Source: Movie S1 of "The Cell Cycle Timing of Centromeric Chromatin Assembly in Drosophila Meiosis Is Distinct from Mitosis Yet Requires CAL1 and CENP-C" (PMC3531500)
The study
The authors use fixed and live imaging plus genetics to ask when in the cell cycle the centromeric histone CID (the fly CENP-A, a histone H3 variant that marks centromeres) is added to centromeres in animal tissues: larval brain mitoses and male and female meiosis.

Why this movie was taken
It is the live-imaging test in somatic tissue, made to check that changes in CID signal measured in fixed, antibody-stained brains are not caused by differences in staining or antibody penetration. It shows live larval brain from transgenic Drosophila melanogaster with no RNAi or drug; the cell of interest is a dividing nonstem (not neuroblast) cell, with other brain cells around it. GFP-CID (green) marks centromeres; H2Av-RFP (red) marks chromatin. Single panel, DeltaVision microscope; 20–30 z sections at 0.2 µm per time point, deconvolved. Seven frames, 6 min apart, so about 36 min; no clock is printed. Scale bar 15 µm.

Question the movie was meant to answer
Does the amount of GFP-CID at centromeres change as a brain nonstem cell divides, and if so, when?

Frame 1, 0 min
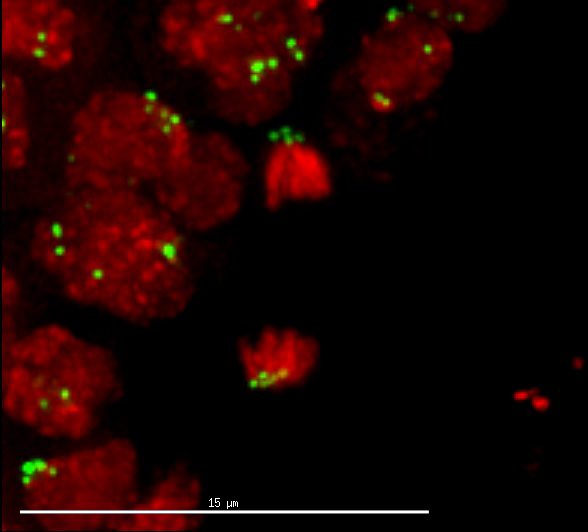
The dividing nonstem cell is in late anaphase. Its sister chromatids have separated into two compact H2Av-RFP masses about 7 µm apart, with GFP-CID at their outward, poleward faces and the chromosome arms trailing toward the midzone. That geometry is what kinetochore microtubules produce when they pull each chromosome by its centromere.

CID replaces H3 in centromeric nucleosomes and specifies where the kinetochore forms. From other work, replication shares existing CID between the sister DNAs, so each division cycle must restore the lost half, in flies with the help of the loading factor CAL1 and of CENP-C. When this happens varies: syncytial fly embryos start loading in anaphase, cultured fly S2 cells load mainly in metaphase, and human cells load in late telophase and G1 (PMC3093364). The movie asks which moment brain cells use, by following GFP-CID at the same centromeres as the cell leaves mitosis. Loading as early as metaphase would already be over.

Each daughter should inherit eight centromeres, but only about five foci resolve per set, so neighbours probably overlap. The set nearer the tissue is about a quarter dimmer than the isolated one, perhaps because it lies at another depth. Both look modest beside the brightest foci in surrounding nuclei, whose decondensed chromatin indicates interphase. Those brighter spots may be several clustered centromeres, so they do not show that the anaphase centromeres are CID-poor. The interphase neighbours can instead serve as a reference for bleaching or focus changes. One time point cannot yet show loading.

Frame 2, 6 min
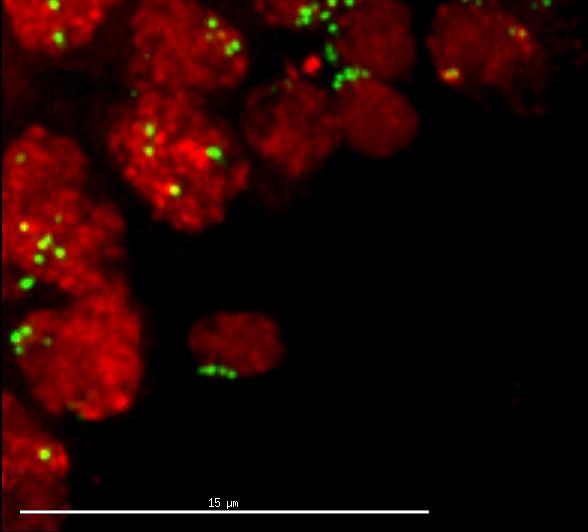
The daughter cells have left anaphase and are rebuilding interphase nuclei. The chromosome arms have merged into smooth, rounded, slightly larger masses with weaker H2Av-RFP, as expected when chromatin decondenses and nuclear envelopes re-form in telophase or early G1. Bleaching is an unlikely cause, since H2Av-RFP has brightened rather than dimmed in a neighbouring interphase nucleus. The daughters now lie roughly 10 µm apart and their axis has turned by about 20°, probably through late spindle elongation plus the tissue movement that also carried and turned their neighbours.

Spindle pulling has left its mark: the centromeres still cluster on each nucleus's outer face, the Rabl arrangement.

The two daughters differ in GFP-CID. The sister's cluster is about 1.6 times its anaphase total, and its individual foci are brighter, while a recognisable interphase neighbour gains under a tenth. This is an early hint that CID is added after anaphase. The isolated daughter does not support it yet: its brightest focus is slightly stronger, but its total is about a seventh lower than in anaphase, within the drift that focus or overlap could produce. The sister started dimmer and now lies against another nucleus with centromeres nearby, so a depth change or a stray focus could explain part of its gain.

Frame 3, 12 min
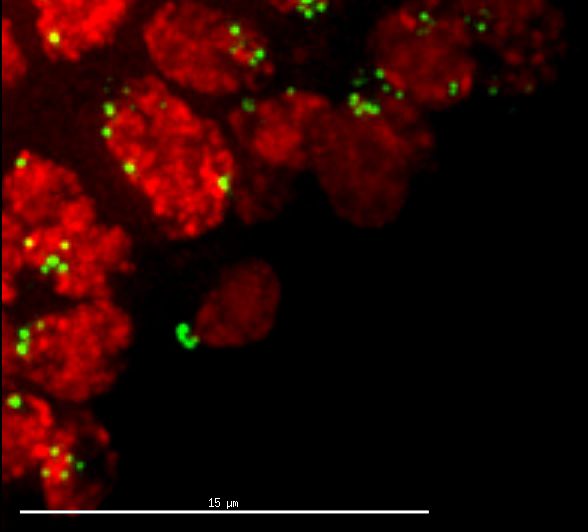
The daughter nuclei are moving further into early G1, and the isolated one now joins its sister in supporting CID addition after anaphase. Its GFP-CID foci are visibly brighter and thicker than at 6 min: the cluster total is up by roughly half from 6 min and about a quarter to a third above anaphase. A reference interphase nucleus has gained only about 15% since anaphase, and its H2Av-RFP has not faded. The isolated daughter's true gain is uncertain, because its brightest pixels are saturated.

Compaction remains an alternative for the brighter peaks: the row of centromeres, about 1.4 µm long, has drawn into a tight hook roughly 1 µm across, so overlapping foci could look brighter without new CID. A higher summed signal is harder to explain by crowding alone. The sister's cluster holds the higher level it reached by 6 min, with little or no saturation, though its crowded neighbourhood makes it a less clean test.

The hook lies at the edge of detectable H2Av-RFP, or just outside it. CID is chromatin-bound, so the centromeric chromatin probably carries too little H2Av-RFP to show. The centromeres still face away from the sister, keeping the Rabl polarity. The nuclear centres are again about 7 µm apart, so part of their earlier separation was probably tissue movement, although the two centromere clusters remain farther apart than in anaphase, nearly 11 µm against 9 µm.

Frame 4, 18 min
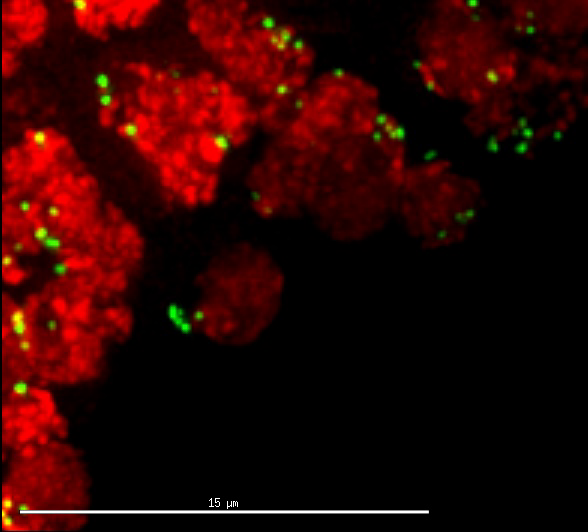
The daughter nuclei continue into early G1, and the isolated one holds its GFP-CID without a clear further rise. Its centromere hook has straightened into a row of about four resolvable foci roughly 1 µm long, with a fifth focus separated at the chromatin edge. The total stays about a third above anaphase, and the resolved foci are individually brighter. This does not exclude compaction, since the row is still shorter than the anaphase row. Nor does it exclude display or focus drift: a large interphase neighbour's foci are also over a quarter brighter than at 0 min, although its H2Av-RFP is level since 12 min. Added CID remains possible here, but the isolated daughter alone no longer shows a gain clearly beyond its neighbour's. Saturation of the brightest pixels hides part of the comparison.

The sister's likely cluster has moved round to the side of its nucleus, as expected if the two daughters keep turning as a pair: their axis has now rotated by more than 40° since anaphase and nearby nuclei have turned too. That cluster is dimmer than at 12 min but still above its anaphase level, and its chromatin has dimmed as well, so it may have moved in depth.

The isolated nucleus has become rounder and slightly larger, probably through continuing decondensation and nuclear import. Most of its centromeres still lie beyond detectable H2Av-RFP on the old poleward side, so Rabl polarity persists.

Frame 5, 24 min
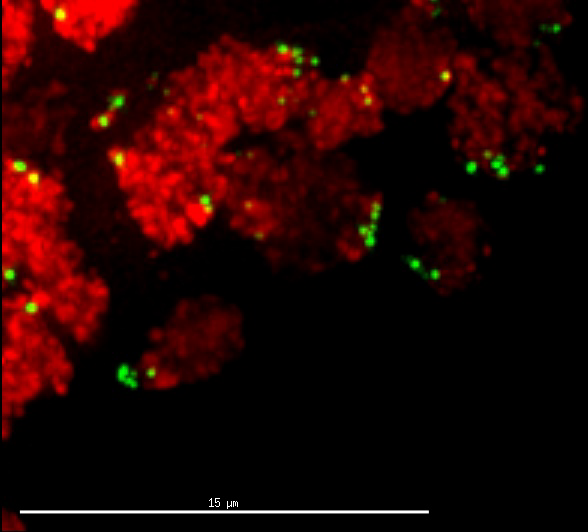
The isolated daughter nucleus appears to be holding its post-mitotic CID in early G1 rather than still gaining it quickly. Its total GFP-CID remains about a quarter above anaphase, without a step up since 18 min, so whatever visible gain occurred came within about 12 min of anaphase. The large interphase nucleus with a dense chromatin block is itself about 15% brighter than at 0 min, which leaves only a small excess, and saturated pixels could hide slower loading.

The row has folded back into a cluster about 1 µm across, with the separate focus still at the chromatin edge. The change of shape at 18 min was therefore not lasting; nuclear rotation or flexible centromeric chromatin could explain both shapes. Rabl polarity persists.

The nucleus has become more elongated and granular, with stronger H2Av-RFP beside the centromeres, probably pericentromeric heterochromatin emerging as the arms decondense.

The tissue has shifted, so foci lost from some neighbours probably left the imaged volume. The larger, dim nucleus whose centromeres form a row on the face turned away from the isolated daughter is probably the sister, because it lies where the pair's steady turning would place it and shows the same dim chromatin with dense material beside the centromeres. Its GFP-CID is about 1.7 times its anaphase level, with almost no saturation. If it is the sister, it is the stronger sign that CID was added, although overlapping nuclei keep the identification short of certain.

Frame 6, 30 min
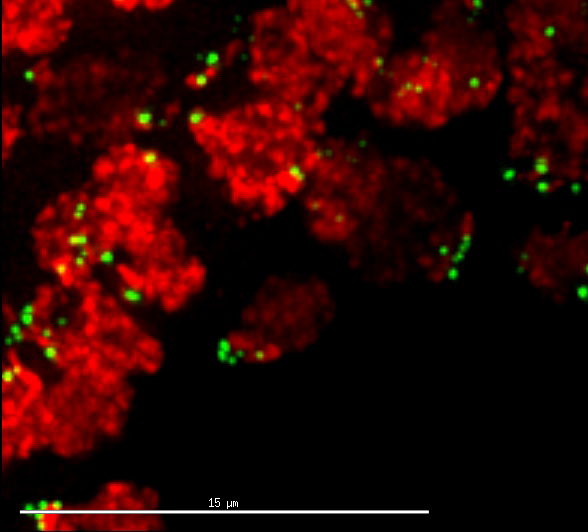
The isolated daughter nucleus is still in early G1, holding its CID while its chromatin reorganises around the centromeres. Its GFP-CID total is within about a tenth of that at 24 min, although several foci, some of them dim, now resolve within the outer cluster. With no rise since 12 min, this fits addition soon after anaphase followed by a plateau, though saturated pixels could still hide slow loading.

A dense H2Av-RFP block has become more distinct and now runs from the separate focus nearly to the outer cluster, while the rest of the nucleus stays dim and fine-textured. This strengthens the idea that pericentromeric heterochromatin links these centromeres to the nucleus. Rabl polarity persists.

The tissue has drifted by more than 3 µm, so the many foci now seen in neighbouring nuclei probably moved into view and are not evidence of loading. The large interphase nucleus followed since anaphase keeps its foci at the same brightness as at 24 min, arguing against general bleaching. The probable sister also keeps its centromere row on the face turned away from the isolated daughter. Its GFP-CID is somewhat lower than at 24 min but still well above its anaphase level, so it too shows no further gain.

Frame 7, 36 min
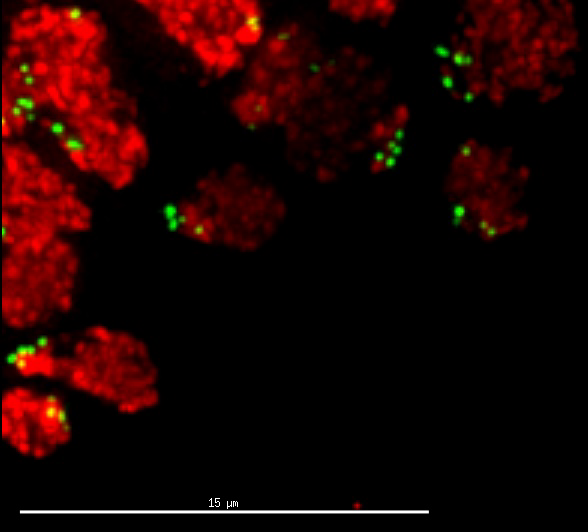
The isolated daughter nucleus ends the movie in what is probably still early G1, with its CID level apparently stable. Its outer centromeres have drawn together into two bright merged foci beside a dimmer one, with the separate focus still at the chromatin edge. Their total is unchanged from 30 min, so the regrouping reads as centromere movement rather than new loading, and Rabl polarity persists.

The dense H2Av-RFP block is as bright as before but has gathered into a broader patch beside the centromeres. The persistence of dense chromatin fits pericentromeric heterochromatin, and nuclear rotation could explain its changed outline. The probable sister shows similar dense chromatin beside its own centromere row, which still points away from the isolated daughter. Its GFP-CID is close to the 30 min level. The tissue drifted by over 5 µm and carried the long-followed interphase reference partly out of view, but another interphase nucleus with a row of centromeres changes only slightly.

Across the movie, the sister's GFP-CID rises between late anaphase and 6 min, and the isolated daughter's between 6 and 12 min; neither rises steadily afterwards. That favours addition at telophase or early G1, as in human cells. The isolated daughter's gain is small beside its neighbour's drift and partly saturated, while the sister's is larger but its identity is less sure after 12 min. Loading before late anaphase, such as the metaphase loading reported for fly S2 cells (PMC3093364), or later in G1 remains untested.

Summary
CID-containing nucleosomes mark where each kinetochore forms. Because replication shares CID between sister DNAs, the cell must later restore the lost half. At 0 min the cell is in late anaphase: spindle pulling has carried two compact chromatid sets apart, centromeres leading and arms trailing. By 6 min the H2Av-RFP chromatin has rounded and dimmed, as telophase or early G1 nuclei re-form. GFP-CID in the sister is about 1.6 times its anaphase level by 6 min; in the isolated daughter it rises only between 6 and 12 min, to about a quarter to a third above anaphase. Neither climbs steadily afterwards, while centromeres regroup and dense chromatin appears beside them, clearly from 24 min. The centromeres keep their poleward, Rabl position as the pair turns by nearly 70°, partly with the tissue. This fits addition at mitotic exit, probably through CAL1, which the movie does not show.

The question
The movie answers partly. GFP-CID appears to increase in both daughters after late anaphase and by 12 min, in telophase or early G1. The best comparison is 0 with 6 and 12 min; later frames support the absence of further gain. A reference interphase nucleus also brightens, by about 15% at 12 min and over a quarter at 18 min, so the isolated daughter's gain exceeds its neighbour's only modestly. Its bright foci are partly saturated, which may hide some gain. The sister's gain is larger and almost unsaturated, but it lies among other nuclei, may have changed depth, and is identified only probably after 12 min. Neighbouring H2Av-RFP also strengthens after 0 min, so imaging conditions or depth changed. Loading before late anaphase, as reported in metaphase S2 cells (PMC3093364), or later in G1 is untested, as is the amount added.

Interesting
1. The isolated daughter's outer centromeres lie beyond detectable H2Av-RFP from 12 min, with dense chromatin between them and the nucleus from 24 to 36 min; the probable sister has similar dense chromatin beside its centromere row. Centromeric chromatin may be H2Av-poor, or may extend into a nuclear protrusion. The position is clear; the cause is uncertain. Lamin, DNA and satellite labels would distinguish these.

2. The sister's foci are about a quarter dimmer than the isolated daughter's in anaphase, yet the two are similar at 12 min, and the sister rises first. The daughters might load at different times, but depth or stray foci are at least as likely; confidence is low. Tracking many isolated pairs with summed z-stack intensities and a fate marker would test it.

3. Centromeres regroup within minutes (hook at 12, row at 18, two merged foci at 36 min) while one focus stays apart from 18 min. This could reflect homologue pairing or one chromosome's distinct anchoring. The movement is fairly certain, though nuclear rotation contributes; the meaning is a guess. Faster imaging with chromosome-specific satellite probes would test it.

